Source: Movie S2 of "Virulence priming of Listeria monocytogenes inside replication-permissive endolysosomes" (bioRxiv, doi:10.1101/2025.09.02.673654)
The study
The authors infect cultured human epithelial cell lines with the bacterium Listeria monocytogenes and film living cells, to study bacteria that are free in the host cytosol or enclosed in membrane compartments (vacuoles).

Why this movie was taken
It is one of a set of films comparing several cell lines. Here the host cells are Huh-7, a hepatocyte-derived carcinoma line, infected with wild-type Listeria (20 bacteria per cell). Orange is mCherry made by the bacteria; magenta is actin, labelled with a live far-red dye (SPY650-FastAct according to the general methods). There is no marker for the vacuole membrane or the host cell outline. The medium contains gentamicin, an antibiotic used after the first hour of infection. Single panel, spinning disk confocal, maximum projection of a z-stack. The printed clock gives time after infection, from 03h16m to 07h42m, 39 frames, about 7 min apart (calculated from the clock). Scale bar 10 µm.

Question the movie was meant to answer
What happens over several hours to the number, grouping and position of the bacteria in these cells, and to the actin signal near them?

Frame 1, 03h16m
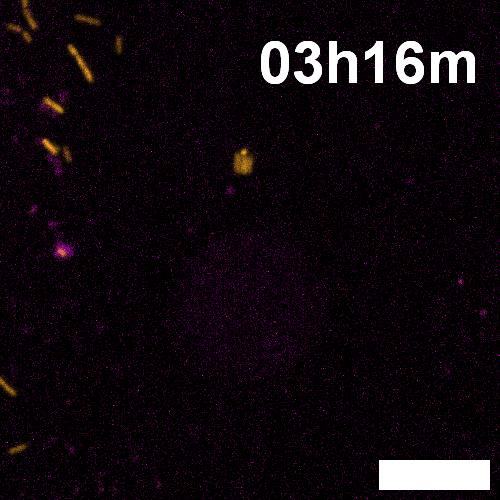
Huh-7 cells are hosting *Listeria monocytogenes*, a bacterium that induces its own uptake into epithelial cells and starts out enclosed in an internalization vacuole. From other work, the pore-forming toxin listeriolysin O and phospholipases break that vacuole. Once in the cytosol the bacteria divide, and their surface protein ActA recruits host Arp2/3 to build actin clouds and then comet tails that push them through the cell and into neighbours. Bacteria still enclosed by membrane cannot reach cytosolic actin, so actin recruitment is an indirect sign of escape. Gentamicin kills extracellular bacteria but enters host cells poorly, so growth seen here should be mostly intracellular. The film asks whether bacteria disperse or stay grouped as they multiply.

At 3h16m the population already shows two arrangements. Most mCherry-positive bacteria are separate rods, and the longest, nearly 4 µm, may be a dividing pair. One group, by contrast, is packed into a compact body about 2 µm across, beside a faint rounded area that is probably the host nucleus. Such tight packing suggests confinement in a vacuole, but without a membrane marker, clumped bacteria remain possible. Actin forms small patches beside a few single rods and one bright focus overlapping mCherry; no clear comet tails are visible, and the packed group has no actin coat.

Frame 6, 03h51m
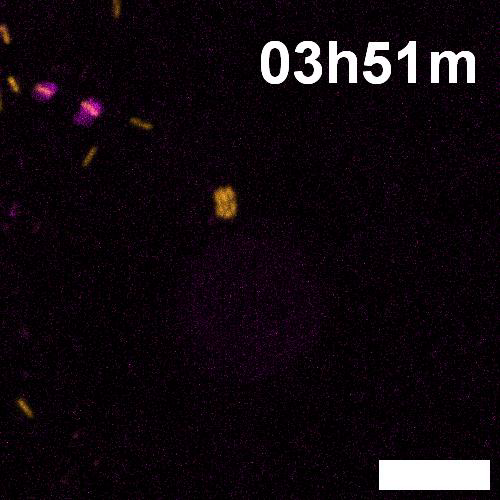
The grouped bacteria are growing together without dispersing, while bacteria outside the group increasingly engage host actin. The packed body stays intact and lengthens from about 2.4 to 3 µm. It now resolves into parallel rods with a mid-length break, suggesting division side by side. Its turning also changes the projected outline, but its total mCherry rises by about half from 3h23m while single rods keep their brightness, which supports real growth. It drifts a few micrometres to the edge of the presumed nucleus, moving and turning as one unit. No actin coat forms, as expected if a membrane keeps ActA from cytosolic actin; bacteria that simply lack actin recruitment remain possible.

The earlier bright focus is a rod in an actin cloud, and from 3h30m a second rod has one too. By 3h51m one cloud is lopsided, perhaps starting to polarise, but no long comet is seen. These two rods have probably reached the cytosol. Many single rods still lack actin and change position between frames, too far apart in time to track securely, and traffic across the field edge hides any net growth.

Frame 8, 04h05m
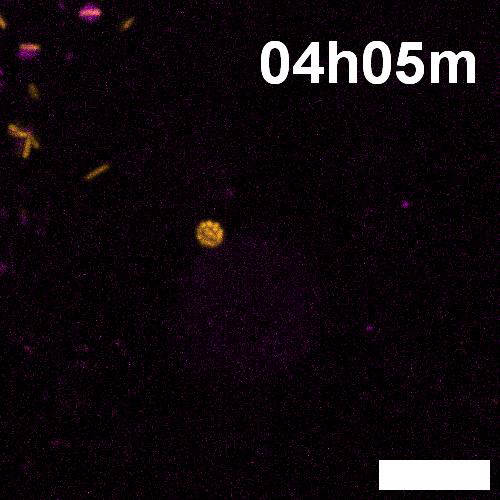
The packed group stays together and now looks like a bundle held inside a rounded boundary. Its outline goes from a 2 by 3 µm block to a disc about 2.5 µm across. Small bright spots line its rim, probably rods seen nearly end-on, as if the bundle has turned or rounded up. Its projected area stays near 5 µm² and its total mCherry rises slightly, so the new shape reflects turning or rounding, not loss of bacteria. It shifts about 3 µm to the edge of the presumed nucleus, mostly in the last 7 minutes, without gaining an actin coat. This strengthens the case for a vacuole, though without a membrane marker adhesion between bacteria remains possible.

Two actin-clouded rods, probably the same pair, move several micrometres away from the nucleus. Their clouds still surround or flank them, without comet tails. A V-shaped pair in one cloud at 3h58m may be division or overlap. Several rods meet loosely nearby with only faint actin, unlike the compact group.

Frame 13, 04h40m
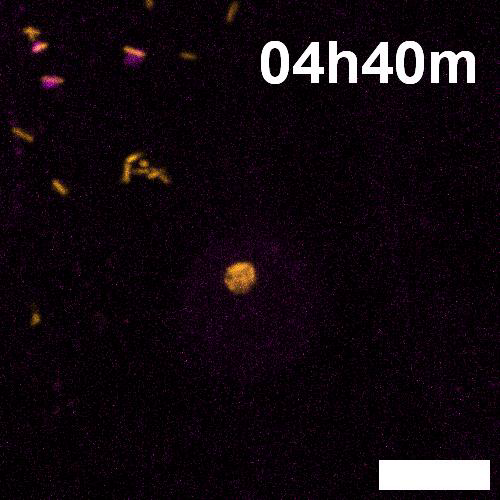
The bacteria in the compact group are multiplying or enlarging without separating, as expected if a vacuole expands around its replicating contents. The body stays nearly circular while widening from about 2.5 to 2.9 µm, and its total mCherry rises by a little over a quarter in 35 minutes. That pace fits the roughly 100-minute doubling reported for Listeria inside long-lived vacuoles of LoVo epithelial cells (PMC7580998), although tilting still affects the estimate. Separate spots merge into a denser mass, perhaps through crowding or turning. No bacteria visibly leave, and no actin coat forms. The group moves from the edge of the presumed nucleus to overlie it, mainly between 4h12m and 4h26m, then settles; whether it lies above, below or in an indentation is unclear.

ActA-driven actin recruitment probably extends to another bacterium: a third clouded rod appears, weakly at 4h26m and clearly by 4h33m. All three clouds remain short and mostly one-sided, without comet tails. An actin-poor, loose string of several short segments appears near the nucleus at 4h40m, too suddenly for division. Several bacteria may have met there, or one or two moving bacteria may have been captured repeatedly during the z-stack.

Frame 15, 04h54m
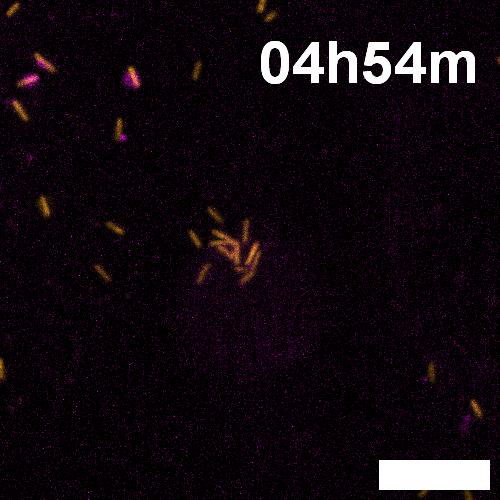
The compact group suddenly breaks open, most likely because its vacuole ruptures and frees its bacteria into the cytosol. At 4h47m it is still a tight body about 3 µm across, slightly lobed at the rim; by 4h54m roughly a dozen separate rods fan out over 6 to 7 µm near the presumed nucleus. So many rods cannot arise by division in seven minutes, so they had accumulated inside, supporting replication within the compartment. Such abrupt, collective release favours a failing membrane over gradual loss of adhesion, though no marker shows the membrane here. In the study's LoVo film, galectin-3 floods similar groups just as they burst. Listeriolysin O, phospholipases or crowding pressure could be responsible.

Actin over the central freed rods, relative to their mCherry, roughly doubles compared with the packed group, as first contact with cytosolic actin would produce. It stays a faint haze without clouds or tails, so this first spread probably did not need comet propulsion. Three short rods appear beside the nucleus at 4h47m and are gone by 4h54m; the group loses no mCherry then, so a leak from it is unlikely. Elsewhere, clouded rods persist, and one rod has a small actin spot at a pole. The loose string is gone by 4h47m, so it was not a stable group.

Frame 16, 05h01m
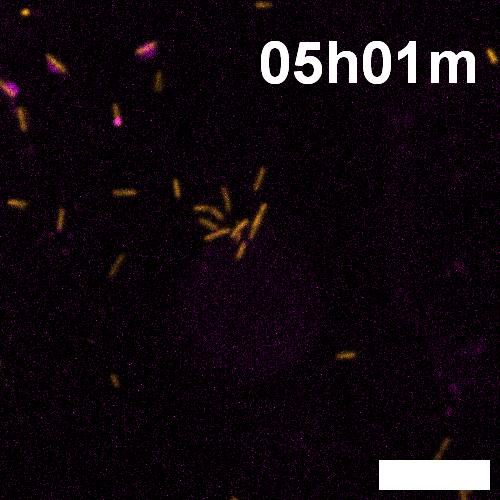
The freed bacteria keep spreading, but slowly, as expected if the barrier that held them is gone and nothing strong is driving them. The group widens only from about 6–7 to just over 8 µm. Overlapping rods separate while their number stays near a dozen, so this is dispersal rather than a burst of division. One rod about 3.5 µm long could be dividing, or two rods lying end to end. The group also shifts 2–3 µm toward the edge of the presumed nucleus, perhaps carried by cytoplasmic movement or by motion of the host cell.

The faint actin haze over these rods fades instead of building into clouds. They have probably not yet assembled enough ActA-driven actin for propulsion; some membrane remnants could also still shield them. Elsewhere, three rods keep their one-sided clouds, and the actin spot on another rod persists at its pole and brightens. This polarised recruitment could precede a comet tail, but none has formed.

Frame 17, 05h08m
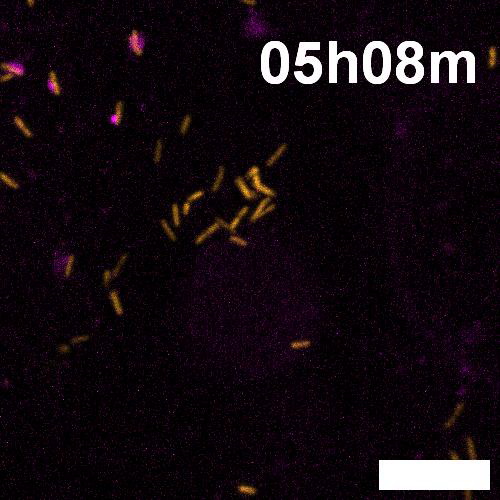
The freed bacteria keep dispersing along the edge of the presumed nucleus, still without visible actin propulsion. The loose group now spans about 11 µm, up from just over 8, and open gaps separate its rods. About fifteen rods lie in this area instead of a dozen. Overlapping bacteria coming apart, nearby singles mixing in, and moving bacteria captured twice during the z-stack could account for that rise; a few end-to-end or V-shaped pairs may be dividing, but seven minutes is too short for a general doubling. Cytoplasmic flow and jostling probably spread them, since none carries an actin cloud fourteen minutes after release was first seen. Missing ActA is an unlikely reason if these cells resemble LoVo, where the study finds ActA already made inside such vacuoles. Poorly polarised or unstable actin assembly, or membrane remnants, could explain the lag.

Elsewhere, the three clouded rods persist, and a diffuse actin patch now flanks another rod left of the nucleus, possibly early recruitment or just host actin. Whether that rod came from the burst is unknown. The rod with the compact actin spot has hardly moved, and its spot now sits beside the pole, so this focus is not yet driving it as a comet tail would.

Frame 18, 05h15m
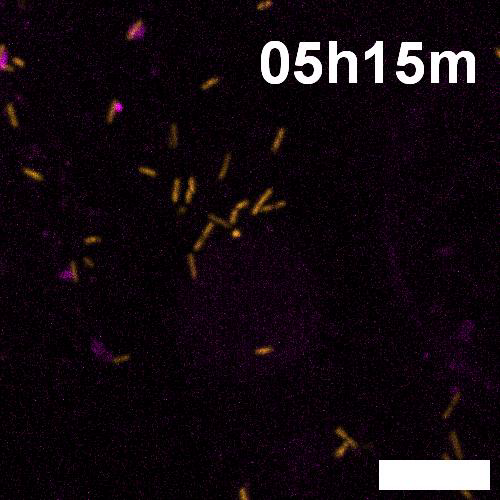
The freed bacteria keep dispersing, and one bacterium elsewhere now carries actin that looks like an early comet tail. Near the nucleus, the crowded knot of three or four rods is gone and the remaining rods lie farther apart. A V-shaped pair and a short end-to-end chain persist, which may be recent daughters still in contact. One rod in the chain now looks bent mid-length, possibly dividing. None has an obvious actin cloud 21 minutes after release was first seen. A bare rod over the nucleus also shifts about 3 µm, so movement without visible actin is common here.

Below and left of the nucleus, a curved actin streak about 2 µm long extends from one pole of a rod, as ActA-driven propulsion would produce, though its direction needs later frames. The rod with the compact spot swings to the spot's other side while the spot hardly moves, suggesting pivoting rather than propulsion. One clouded rod can no longer be tracked, and a new cluster far below the nucleus has no traceable origin.

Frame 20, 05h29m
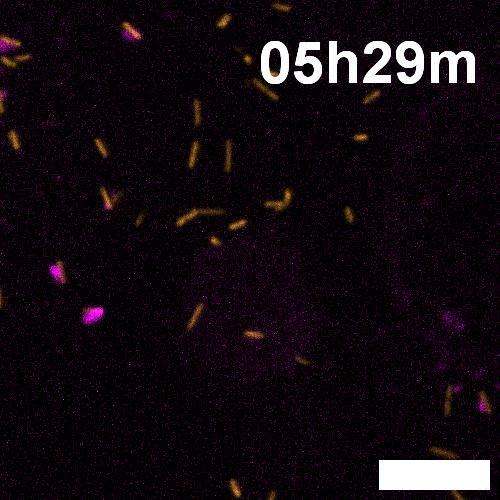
The freed bacteria keep spreading around the presumed nucleus without visible actin, while a few other bacteria build denser actin clouds. The last crowded knot at the nuclear edge still holds at 5h22m, but by 5h29m only a few pairs and singles remain there. One bare rod slides several micrometres down along the nucleus. Other bare rods appear farther out, though whether they came from the burst group is unclear. An angled end-to-end pair and a bent chain could be recent divisions or simple contacts.

The actin streak called an early comet tail last time does not lengthen. By 5h22m actin gathers around the rod, and by 5h29m what is probably the same bacterium sits about 4 µm away inside a bright, compact cloud. The patch left of the nucleus also brightens, supporting real ActA-driven recruitment. The rod with the compact spot probably travels several micrometres with the spot at its apparent front, so that spot is unlikely to be pushing it. A clouded rod also appears near the field edge, far from the burst group.

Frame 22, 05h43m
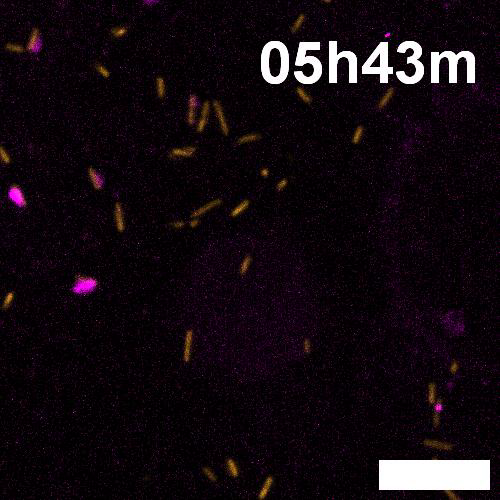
One or two more bacteria are probably recruiting host actin, and one of them lies among the rods scattered above the presumed nucleus. That rod stays almost in place while going from bare at 5h29m to faintly actin-positive at 5h36m, then carries clear actin toward one pole at 5h43m. This stepwise build-up fits ActA gradually engaging Arp2/3. If the rod came from the burst group, which cannot be confirmed, recruitment began roughly 40 minutes after release. Most neighbouring rods remain bare and keep rearranging without an obvious rise in number.

Left of the nucleus, a heavily clouded bacterium travels about 8 µm outward, faster in the second half. At 5h36m its cloud lies mainly on the leading side, so it is not pushing like a comet tail; drift or host-cell movement could contribute. The other dense cloud shifts only 3–4 µm. Nearby, a rod gains a flanking patch while another lacks the earlier polar spot, but their identities are uncertain.

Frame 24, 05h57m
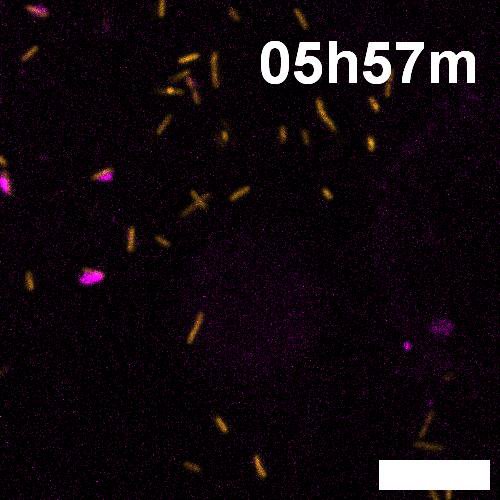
One bacterium left of the presumed nucleus steadily strengthens its hold on host actin, consistent with ActA-driven Arp2/3 activity building on its surface. Its flanking patch, still faint at 5h43m, becomes a bright, one-sided cloud by 5h50m and remains so at 5h57m, while the rod turns but moves less than 1 µm. So recruitment, even when lopsided, is not yet producing propulsion. The dense cloud below it also shifts only about 1 µm. Above the nucleus, the actin-positive rod keeps a weak signal that spreads along it instead of building up, so recruitment proceeds unevenly between bacteria.

Most rods remain bare and keep rearranging. Several gather loosely around that rod and others cross in an X, too abruptly to be division, and their total shows no clear rise. Right of the nucleus, a compact actin spot near two rods at 5h43m has no reliable successor; by 5h57m a similar spot lies away from any visible bacterium, so such spots may be host actin structures.

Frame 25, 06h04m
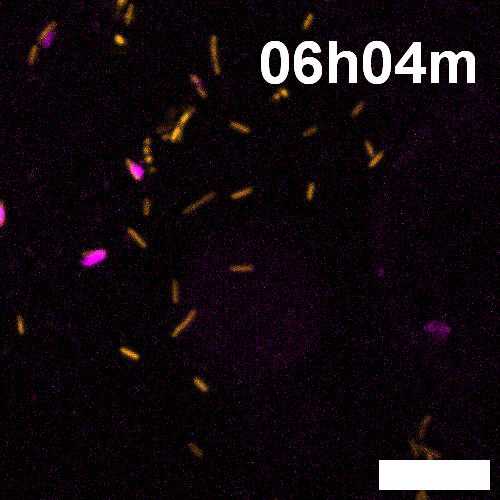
The bacteria with the strongest actin clouds keep recruiting host actin without converting it into directed propulsion. Left of the presumed nucleus, the clouded rod that had barely moved now turns and shifts nearly 3 µm toward the nuclear side. Its actin sits mainly on the leading flank, the wrong place for a pushing comet tail, so drift or host-cell movement is more likely. The dense cloud below it moves less than 2 µm and stays compact. Farther out, a faintly actin-positive rod probably now carries a more distinct one-sided patch. The weakly labelled rod above the nucleus hardly changes, so ActA-driven recruitment still varies between bacteria.

Bare rods rearrange again: the X is gone, leaving a single rod about 3 µm long nearby, while others overlap in a new knot. Beside it, a beaded string may be one bacterium moving during the z-stack. Total number shows no clear rise. The bacterium-free actin patch right of the nucleus persists beside a faint, curved actin band that is probably a host cell border, which supports a host origin.

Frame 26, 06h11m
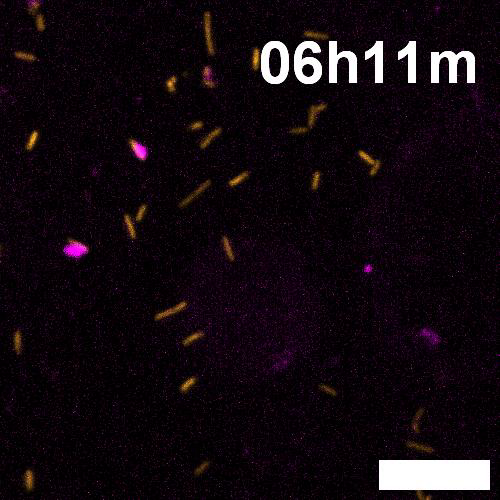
Many bacteria above and left of the presumed nucleus are probably being carried together by host cytoplasm or cell movement, as several bare rods, including the longest ones, shift 1–2 µm the same way, away from the nucleus. The strongly clouded rod moves about as far in roughly that direction, so although its actin now sits toward the trailing pole, this need not be ActA-driven propulsion. The dense cloud below it shifts about 2 µm outward and stays compact, without a comet tail.

The new knot loosens into separate bare rods and the beaded string disappears, so both were transient arrangements, unlike the group that stayed packed for over an hour and a half before bursting. Two long rods each measure about 0.4 µm longer, reaching nearly 4 µm; this would fit growth before division, but tilting could also explain it. Total number shows no clear rise. The weakly actin-positive rod keeps its signal, and the bacterium-free actin spot right of the nucleus brightens, supporting a host origin.

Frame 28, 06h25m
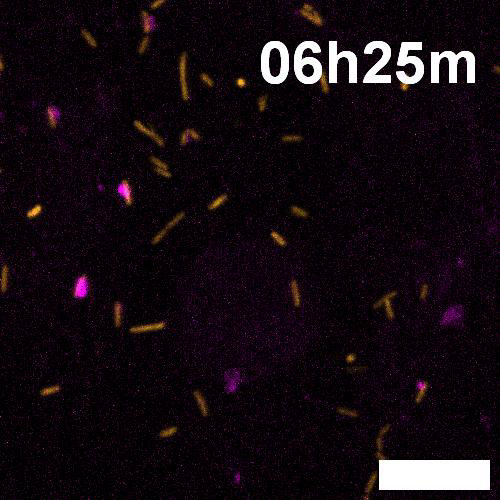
Host cytoplasm or cell movement again appears to carry many bacteria together, now more strongly and in a new direction. Rods above and left of the presumed nucleus barely shift until 6h18m, then slide about 3–5 µm downward and to the left, bare and actin-positive alike. The nucleus hardly moves and an actin patch to its right moves the opposite way, so stage drift alone cannot explain this.

The two strongest actin clouds travel about 3–4 µm with this flow. One rod's actin switches to the leading side, then to a flank, while the other stays compact, so neither behaves like a comet tail. The weakly actin-positive rod probably persists beside another rod in an arch-shaped contact. Right of the nucleus, the bacterium-free spot disappears and another spot appears at a rod's pole; their relationship is unknown.

The two long rods lengthen slightly again, to about 4 µm, without visibly separating. Bacteria entering at the field edge can explain more rods without division.

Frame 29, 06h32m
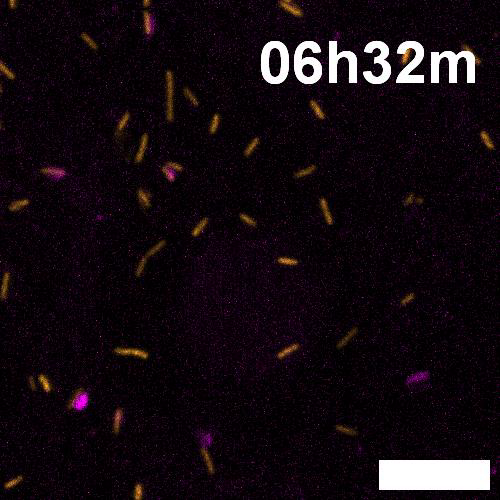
Two things stand out: a long bacterium is probably dividing, and host cytoplasm or cell movement is carrying the population faster and less evenly. The roughly 4 µm rod left of the presumed nucleus keeps its length but bends sharply at mid-length, as two daughters would when hinged at a septum. This supports growth over tilting as the reason for its earlier lengthening, although the halves have not separated. The other long rod reaches about 4.5 µm unbroken.

Rods above the nucleus shift about 2–3 µm down and left, while below and left of it what is probably the dense cloud and a faintly actin-positive rod travel nearly 10 µm in parallel. Such shared motion favours transport over ActA-driven propulsion, and the cloud remains compact. The curved actin band right of the nucleus is no longer visible, so the host cell's own border has probably shifted too. The other strong cloud has no secure successor: its actin may have weakened, or it left the imaged volume. The arch-shaped contact's actin brightens, consistent with stronger recruitment there. No comet tail appears.

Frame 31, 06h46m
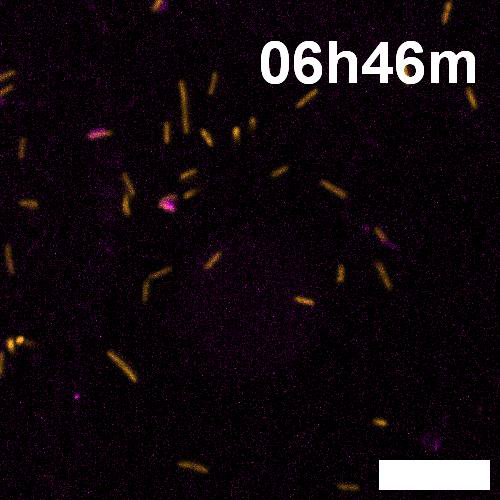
The probable division left of the presumed nucleus is progressing: the bacterium's two halves now meet at a sharper angle but stay in contact, as daughters hinged at a septum would. The other long rod reaches about 4.8 µm. It also appears kinked near one end at 6h39m, but is straight again at 6h46m with a separate rod beside it, so the kink was probably overlap.

Host cytoplasm or cell movement still carries bacteria unevenly. The dense actin cloud and its neighbour travel 6–7 µm outward together by 6h39m and are then gone, probably out of view. Nearer the nucleus, several rods, including the hinged pair, turn down and right in the second half. A jumble beside the arch-shaped contact appears and dissolves within single intervals, far too fast for replication.

That contact compacts and keeps strong actin. Another clouded rod, probably the same one, ends with actin on its trailing side, and a faint streak leaves a rod right of the nucleus. Either could reflect early propulsion, but no long comet forms. Total number shows no clear rise.

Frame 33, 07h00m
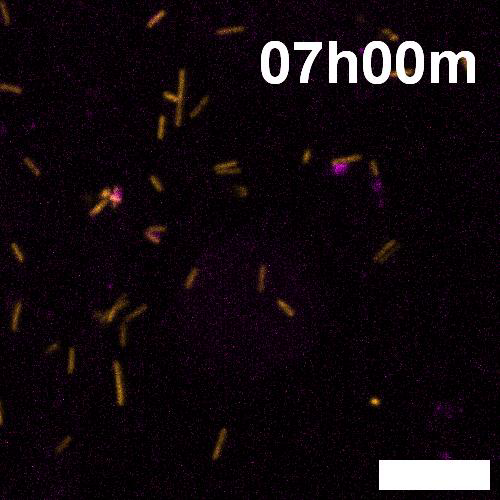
A bacterium right of the presumed nucleus now gives the best evidence so far of ActA-driven propulsion. What is probably the rod with the faint streak at 6h46m carries actin at its rear by 6h53m. By 7h00m it has moved about 6 µm away from that side, faster in the second half, trailing a tapering tail about 2.5 µm long. Actin behind the travelling pole is what a comet needs, so the earlier streak was probably its beginning. Cytoplasmic flow may add to the movement, but the neighbouring rods do not all follow it.

Close by, what is probably a previously bare rod gains an arc of actin, then a dense one-sided cloud, so recruitment is spreading to more bacteria. The arch-shaped contact instead loses actin, showing that recruitment can reverse.

The hinged pair stays together, and the longest rod, about 5 µm, remains unbroken. Side-by-side pairs appear too quickly to prove division, and total number shows no clear rise.

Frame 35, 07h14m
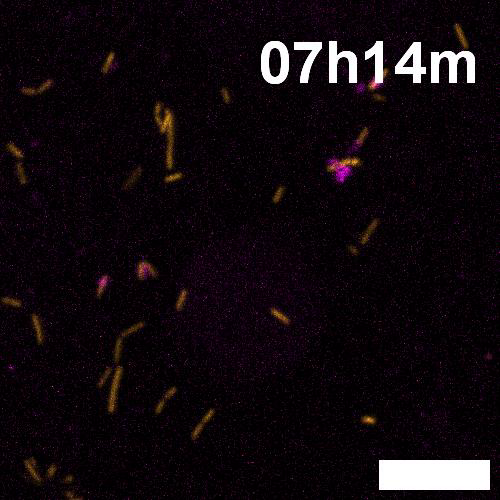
The rod with the comet tail surges ahead, then stalls, as ActA-driven propulsion often does when actin assembly behind it falters. By 7h07m it has advanced about 4 µm, trailing a curved tail perhaps 5 µm long. The curve fits a turning path and supports propulsion over simple drift, although its far end meets the neighbouring actin cloud and may partly belong to it. By 7h14m the rod is about 1 µm back from that point, with a short, straight tail, so tail actin has probably disassembled faster than new actin formed.

That neighbouring cloud grows into two dense lobes. Left of the presumed nucleus, a clouded rod moves about 3 and then 5 µm, farther than nearby bare rods, with actin at its trailing end, so propulsion may add to flow. The arch-shaped contact regains actin, so its earlier loss was temporary.

The hinged pair stays joined. The side-by-side pair right of the nucleus becomes a single rod, which argues against division there. Total number shows no clear rise.

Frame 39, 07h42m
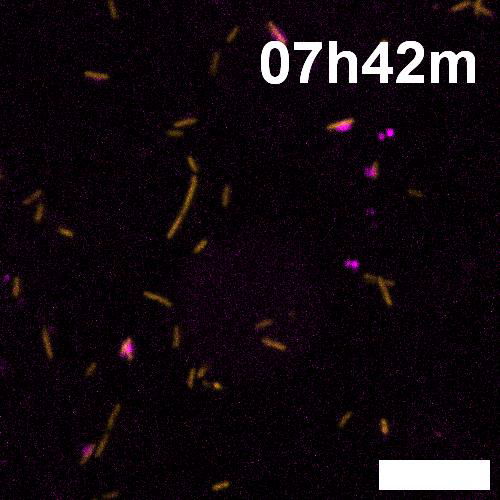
The strongest bid for ActA-driven propulsion collapses, and by the last frame the bacteria are still scattered. The comet-tailed rod still trails 2–3 µm of actin at 7h21m, but the tail shrinks to a polar spot by 7h28m, then to a flanking cloud as the rod moves back toward its tail side. Actin assembly has probably become too weak or poorly polarised to push. The neighbouring two-lobed cloud vanishes by 7h21m and a bright spot without a visible bacterium appears about 3.5 µm away. What is probably the same spot keeps its brightness to 7h42m while shifting several micrometres, so it is long-lived and mobile, either actin shed by a bacterium or a host structure. A second such spot travels with a strongly clouded rod that arrives from the upper right and moves about 3 µm per interval after 7h28m, without a comet tail.

Left of the presumed nucleus, bare and actin-positive rods alike slide several micrometres the same way, so host cytoplasm or cell movement still dominates transport. The arch-shaped contact loses, then regains actin. The longest rod reaches about 6 µm unbroken, and another below and left of the nucleus grows from about 4.2 to 4.5 µm by 7h35m, suggesting growth with delayed division. The hinged pair may have straightened, but its identity is uncertain. More objects are visible at 7h35m, including strings of short segments, but fewer at 7h42m, so motion during the z-stack and field-edge traffic could explain the rise. No compact group re-forms.

